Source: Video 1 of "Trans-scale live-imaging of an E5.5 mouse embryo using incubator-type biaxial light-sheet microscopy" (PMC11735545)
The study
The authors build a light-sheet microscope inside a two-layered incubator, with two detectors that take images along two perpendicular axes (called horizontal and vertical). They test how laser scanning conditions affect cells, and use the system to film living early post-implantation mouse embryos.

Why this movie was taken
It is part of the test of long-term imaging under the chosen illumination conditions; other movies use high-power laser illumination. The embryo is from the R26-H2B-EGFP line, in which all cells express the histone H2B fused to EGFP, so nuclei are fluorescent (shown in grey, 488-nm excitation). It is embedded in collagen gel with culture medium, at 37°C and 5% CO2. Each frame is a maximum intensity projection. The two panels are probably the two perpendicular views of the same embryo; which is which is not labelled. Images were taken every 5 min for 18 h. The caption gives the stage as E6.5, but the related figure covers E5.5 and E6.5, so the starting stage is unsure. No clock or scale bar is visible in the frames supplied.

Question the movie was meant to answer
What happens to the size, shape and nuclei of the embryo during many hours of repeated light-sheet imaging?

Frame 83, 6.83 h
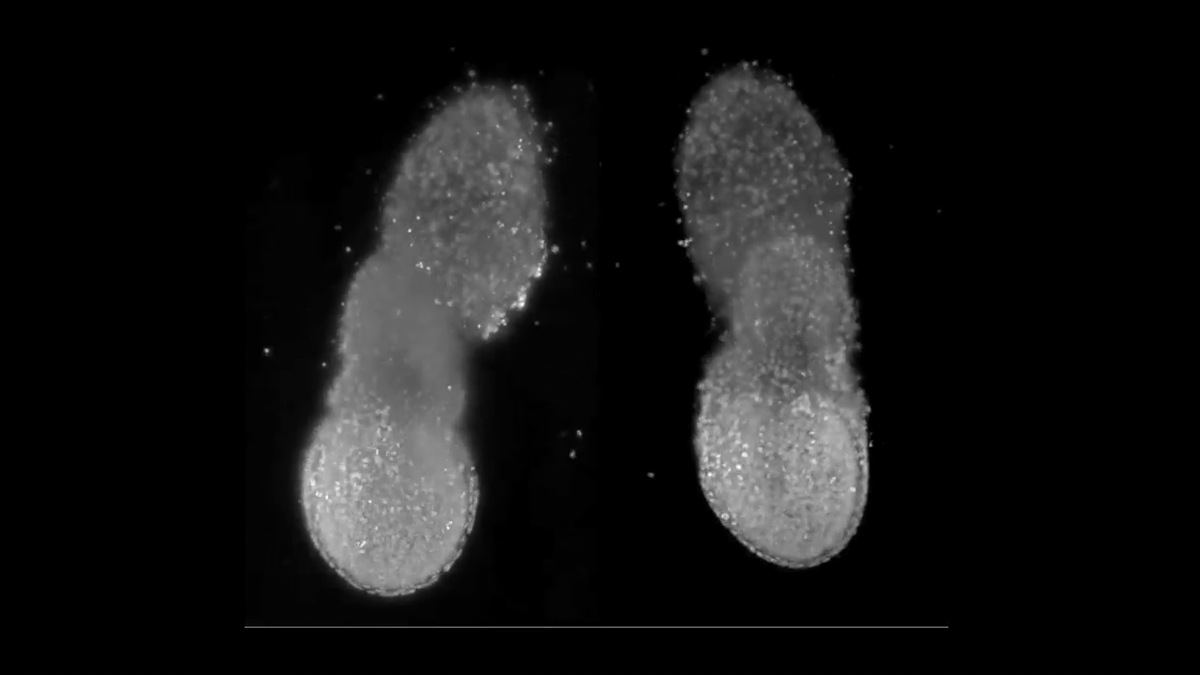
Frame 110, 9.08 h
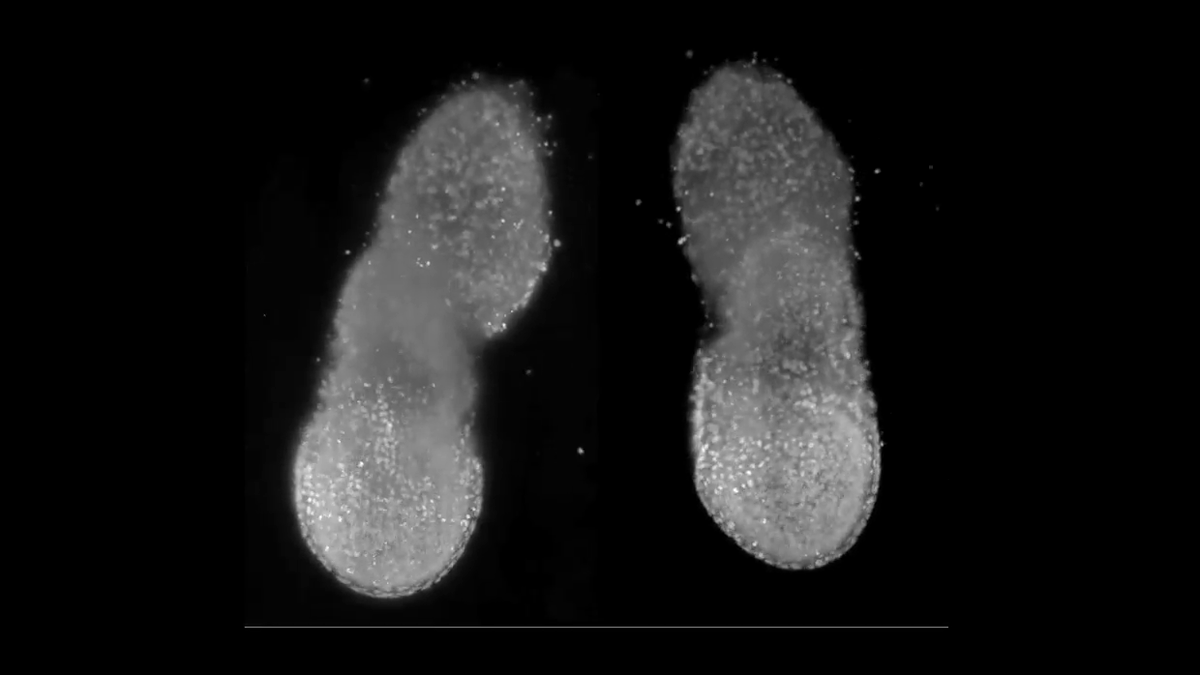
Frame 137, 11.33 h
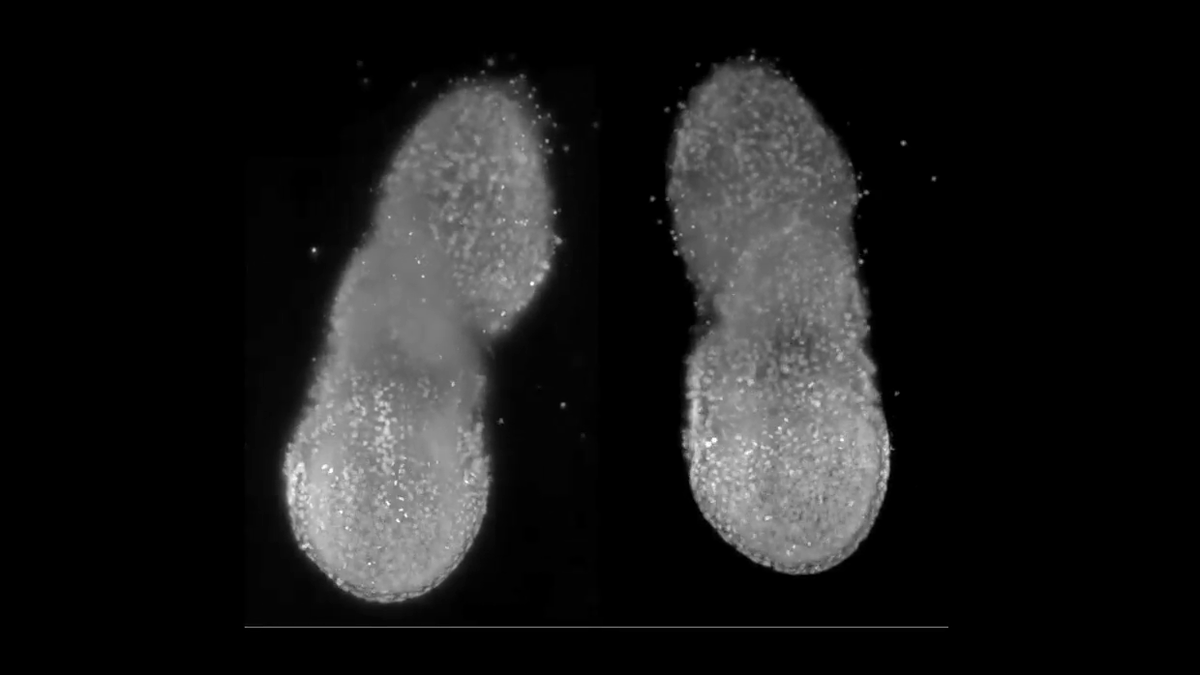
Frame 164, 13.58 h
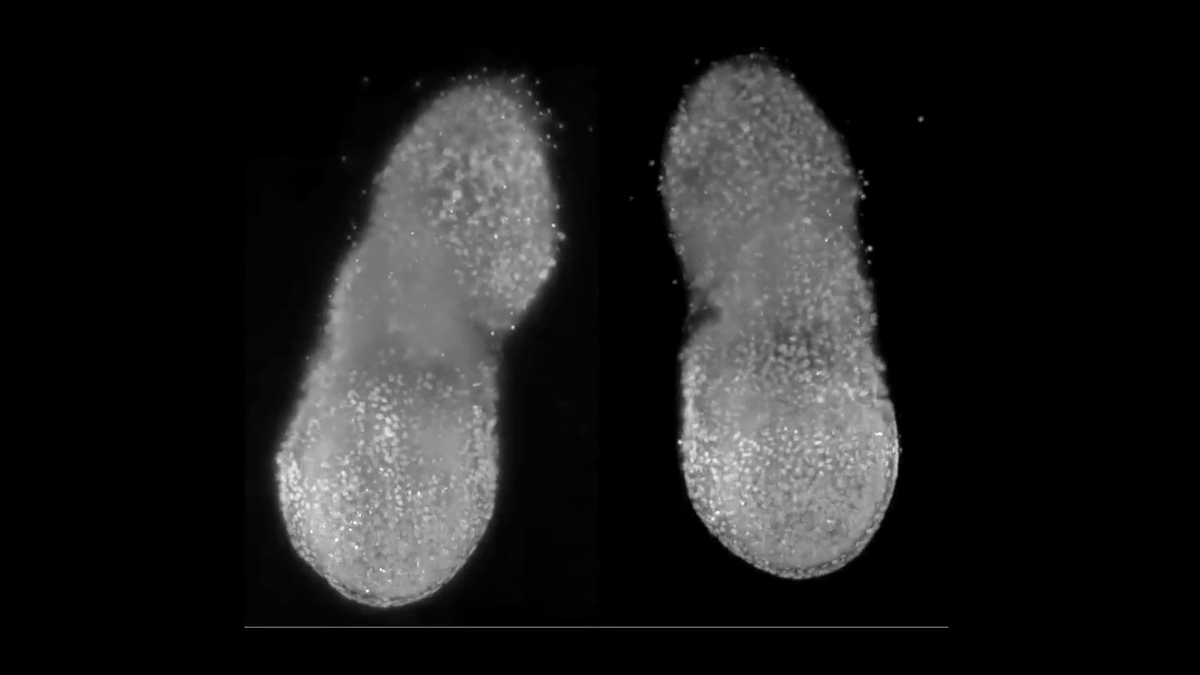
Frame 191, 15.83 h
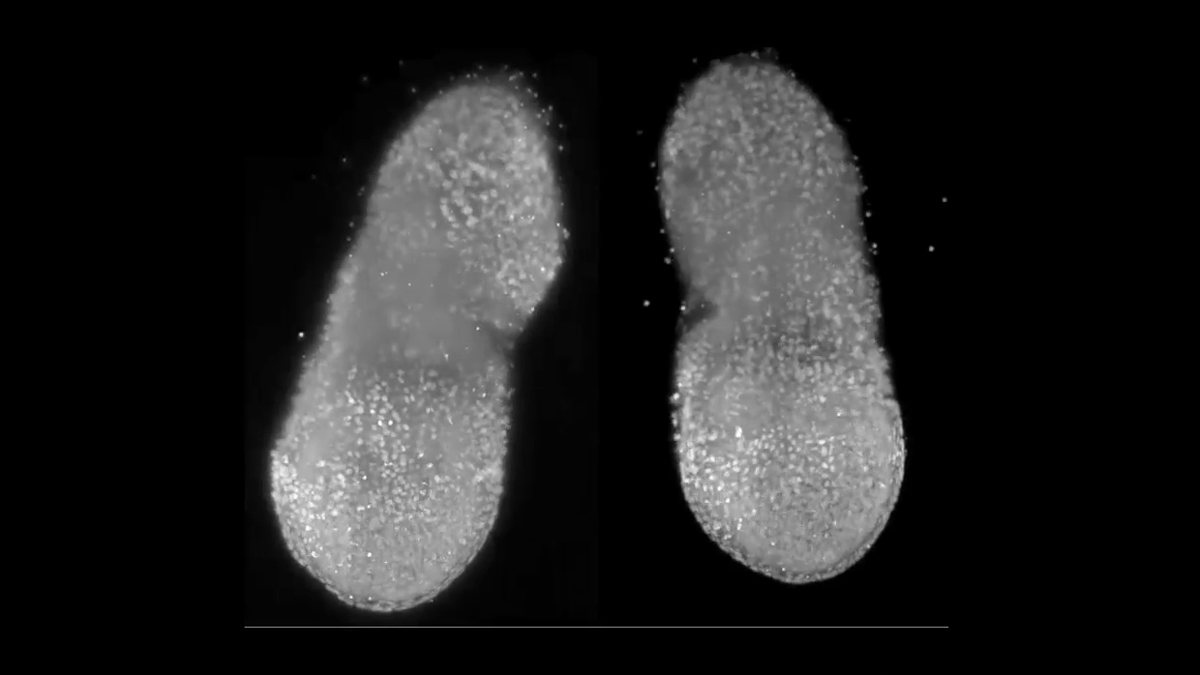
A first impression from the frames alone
Local, lined-up burst of near-synchronous mitoses along the proximodistal midline. Seen: at 11.25 h several very bright bars and paired bars lie in one or two short files parallel to the long axis. At 11.33 h they look more separated, and by 11.75 h the file is no longer recognisable. Neighbouring nuclei are not condensed. Known: the gastrulating epiblast cycles fast, with elevated proliferation reported near the streak. Inference: neighbours share cell-cycle phase, either because they are a recent clone spread along the axis or because cells in or beside a streak are locally synchronised. The linear order, beyond the synchrony itself, is not explained by the notes.

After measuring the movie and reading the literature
Six neighbouring cells divide together in a line
In one living mouse embryo, filmed from about day 6.5, about six neighbouring cells lined up along the long axis divided within about 15 minutes, but this was seen once and a timing-shuffle test does not separate it from coincidence.

What could not be shown comes first. A claim of special synchrony needs a cluster larger than shuffled timing gives, and that test came out against it. A claim about clones or the primitive streak needs tracking back one cell cycle, depth and a tissue marker; depth was tried and failed, the others cannot be had from these projections.

What is seen is real. About 11 hours into the film of one embryo labelled E6.5, a short file of nuclei condenses and divides. Clumps appear at 11.08 h, a ring and plates at 11.17 h, at least three separating pairs at 11.25 h, two more at 11.33 h, then daughters that fade. About six mothers, five of them clear, lie in a strip roughly 40 micrometres long. Four of the five clear divisions separate mainly across the file and one along it, so the two parallel rows in frame 136 are largely sister plates. Duplicate frames, drift and a sideways ghost are excluded.

Is it special? It is the densest group of transient figures in either view. Yet shuffling event times by up to an hour gives an equal cluster somewhere in the panel in 11-32% of trials. The E5.5 movie, the only other one scored, has none beyond chance. Across the whole film, divisions close in space are mildly close in time. In the left view this excess is just as strong at larger distances; in the right view it is more local, which counts against pure coincidence. The line is unusual for six random points (P = 0.013) but was chosen after looking.

Where is it? Figures in the two views match at a fixed vertical offset, so the left camera faces the side with the thicker wall in section. That may be the posterior side, but nothing marks it. For the six cells no match beats its controls, and even the positive control does so only narrowly. Whether they are visceral endoderm, epiblast or mesoderm is therefore unknown, and part of the line may be projection. The wide cavity argues against mitoses along an edge-on slit.

The paper text and Fig 4, the one figure linked to this movie, do not mention it. The nearest work opened describes concerted divisions in visceral endoderm. A compact epiblast clone fits poorly with the authors' count that daughters separate in 71 of 72 epiblast lineages.

Verdict: a real cluster of divisions, seen once in one embryo. Coincidence in fast-cycling tissue is the leading account, at about 60%; local synchrony remains possible at about 30%. The unprojected volumes, tracked back by one cycle, would decide.

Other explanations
1. Local synchrony from shared clonal origin or a streak cue (about 30%). For: 6 divisions within about 15 min; short-range pair excess in the right view. The left camera faces the side forming the left edge of the right panel: same-height matches peak at dy -28 to -24 px (161 pairs, other bins at most 43). That wall is the thicker one, so the file could lie on the posterior midline (inferred, no marker). Against: cluster test not significant; no back-tracking; the paper finds epiblast daughters apart in 71 of 72 lineages and visceral endoderm daughters close in 155 of 160, so a compact epiblast clone is unlikely, a visceral endoderm clone is not excluded.
2. Alignment by projection, cells at different depths (overlaps the lead; about 40%). For: candidate matches lie about 20-28 px and about 60 px inside the edge. Against: those matches are unreliable. Best time-course correlations for the six cells are 0.56-0.73, none above its control bands (0.75, 0.67, 0.76, 0.75, 0.87, 0.86). The positive control, a large dividing cell, is only just above its own (0.90 against 0.87), so the test is weak; that match rests mainly on the eye, since it splits in both views at frame 137.
3. Mitoses lined up along a slit cavity seen edge-on (under 5%): V2 shows a wide cavity.
4. Ghost, duplicate frame or drift (under 2%): checks.
5. Dying cells (under 3%): clumps become plates, then separating pairs, then fading daughters.
6. Embryo-wide release from arrest (about 5%): left-panel transients rise to 23 at frame 136 from 8-19 nearby, but equal or higher counts occur at frames 121, 189 and 202-208.

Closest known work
Nearest opened: PMC6553843 (passages), concerted cell divisions in mouse embryonic visceral endoderm during AVE migration. Same: coordinated divisions in a post-implantation mouse embryo. Differs: started at E5.5, FUCCI reporter, visceral endoderm, not a linear file. What is left as new: only a single linear, E6.5 example of unknown tissue.
PMC3704669 (passages): light-sheet H2B-GFP embryos at E6-6.5, apical mitosis with interkinetic nuclear migration; no neighbour synchrony in the passages read.
PMC10171865 (passages): scattered, largely asynchronous ingression at the streak; not about mitosis timing.
PMC7616279 (abstract only): proliferation burst and crowding-induced delamination.
Mathiah et al. 2020 EMBO Rep, on frequency and position of mitosis in the gastrulating epiblast: seen only in a reference list, not found by search, content not checked.

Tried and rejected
Counting all bright blobs: follows overall brightness, replaced by transient detection. First linking merged the burst into two events, so its Knox result says nothing about the burst itself; relinked for a check. Slit-cavity idea rejected with V2. Depth by matching views failed for all six cells and was marginal for its control (0.90 against 0.87). Back-tracking by one cycle was not attempted: a 5-min projection of crowded nuclei does not allow it (inference).

